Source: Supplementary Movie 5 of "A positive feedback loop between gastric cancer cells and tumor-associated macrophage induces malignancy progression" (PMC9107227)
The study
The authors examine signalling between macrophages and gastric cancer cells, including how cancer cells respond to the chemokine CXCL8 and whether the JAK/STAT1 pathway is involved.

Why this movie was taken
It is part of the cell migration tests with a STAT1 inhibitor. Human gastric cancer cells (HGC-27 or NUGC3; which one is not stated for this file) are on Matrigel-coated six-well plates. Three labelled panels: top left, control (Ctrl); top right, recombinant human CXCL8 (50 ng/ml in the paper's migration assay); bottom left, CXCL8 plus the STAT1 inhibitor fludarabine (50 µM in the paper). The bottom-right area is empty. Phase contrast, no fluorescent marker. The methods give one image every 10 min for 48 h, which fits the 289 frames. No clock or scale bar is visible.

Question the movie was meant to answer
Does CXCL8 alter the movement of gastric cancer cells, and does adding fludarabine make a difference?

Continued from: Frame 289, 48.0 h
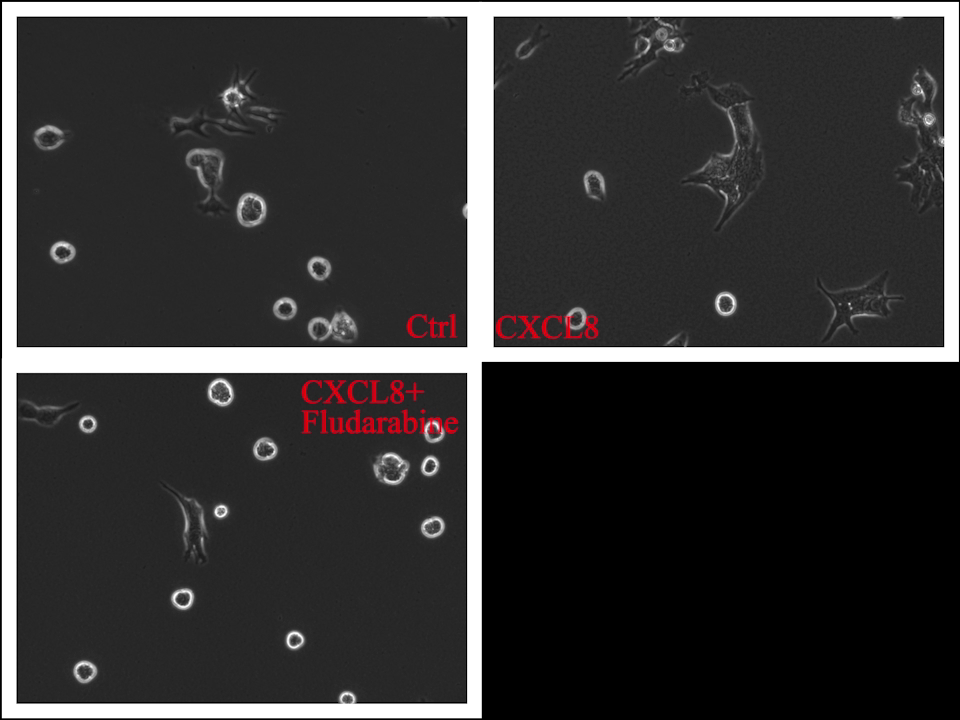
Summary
Rounded gastric cancer cells settle on Matrigel, gain grip, and meanwhile grow as compact groups. Integrin adhesion, actin protrusion and actomyosin contraction probably drive the spreading, though none is labelled. At 0 h nearly all cells are round. With CXCL8, an edge pair elongates from about 7 h, and one still-round cell covers about five diameters of path (under four net) by 10.8 h, leaving a dark trail. It probably divides at 25.2 h. Another CXCL8-treated body is a four-pointed star by 25.7 h, and the central group forms a broad crescent by 40.5 h. One control cell elongates briefly by 10.8 h, but lasting control spreading begins around 27-28 h. With fludarabine, the first thin processes appear near 30 h and one spindle forms by 40.5 h, while most neighbours stay round at 48 h. In every condition, lone round cells split into doublets and close up again, mostly between 16 and 31 h, and bodies that stay round enlarge about two- to fourfold in area. Division with re-compaction is the likeliest cause, so many late "cells" are small groups. Spread bodies round up, divide and re-spread, changing shape more than position.

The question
The movie answers this partly. CXCL8-treated cells spread earlier and more widely than controls (10.8, 28.5 and 48 h), and the only long-distance traveller is among them (10.8 h). Most others travel little, so the evidence favours altered spreading over faster migration. Controls partly catch up by 40.5 h, suggesting an effect on timing or extent. The companion receptor-silencing movie (Additional file 7), with similar-looking cells, shows the same direction: wide spreading with CXCL8, almost none in its control. Adding fludarabine coincides with later, rarer spreading: none is evident at 28.5 h, but spindles are present at 40.5 and 48 h. Six of seven lone treated cells followed still formed a doublet, so a complete arrest of growth or division is not the explanation. Partial STAT1 involvement fits, but milder drug stress could do the same: in mesothelioma cells the drug lowers STAT1 and also blocks nucleic acid synthesis (PMC8068714). There are about a dozen starting bodies per field, one field per condition, and no fludarabine-only panel.

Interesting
First, several spreading bodies arose from compacted pairs or initially large bodies: the central fludarabine spindle, two control spreaders and the CXCL8 star. Contact, size or cell number may promote grip. My confidence is low to moderate, because the control trio and another fludarabine pair compacted yet stayed round. Seeding sorted singles and doublets, with or without E-cadherin blockade, and labelling nuclei would test this.

Second, the roaming CXCL8 cell travelled while round, and its trail later bent with it, shortened and gathered into a crumpled patch by about 23 h. The trail therefore behaves as pliable, tethered material, perhaps shed membrane or a strip of loosened matrix, rather than a fixed groove. The movement is clear, the composition unknown. Fluorescent matrix, a membrane dye, and protease or ROCK inhibitors could separate these.

Third, cells seem to divide and re-compact in all conditions, including fludarabine. One control doublet later opened into three or four lobes before closing again, as two successive divisions would. Confidence is fairly high for division and moderate for any one event; histone and membrane reporters would settle it. Counting outlines in this assay would miss most of the growth, and the centre of a growing group is a poor measure of single-cell migration.

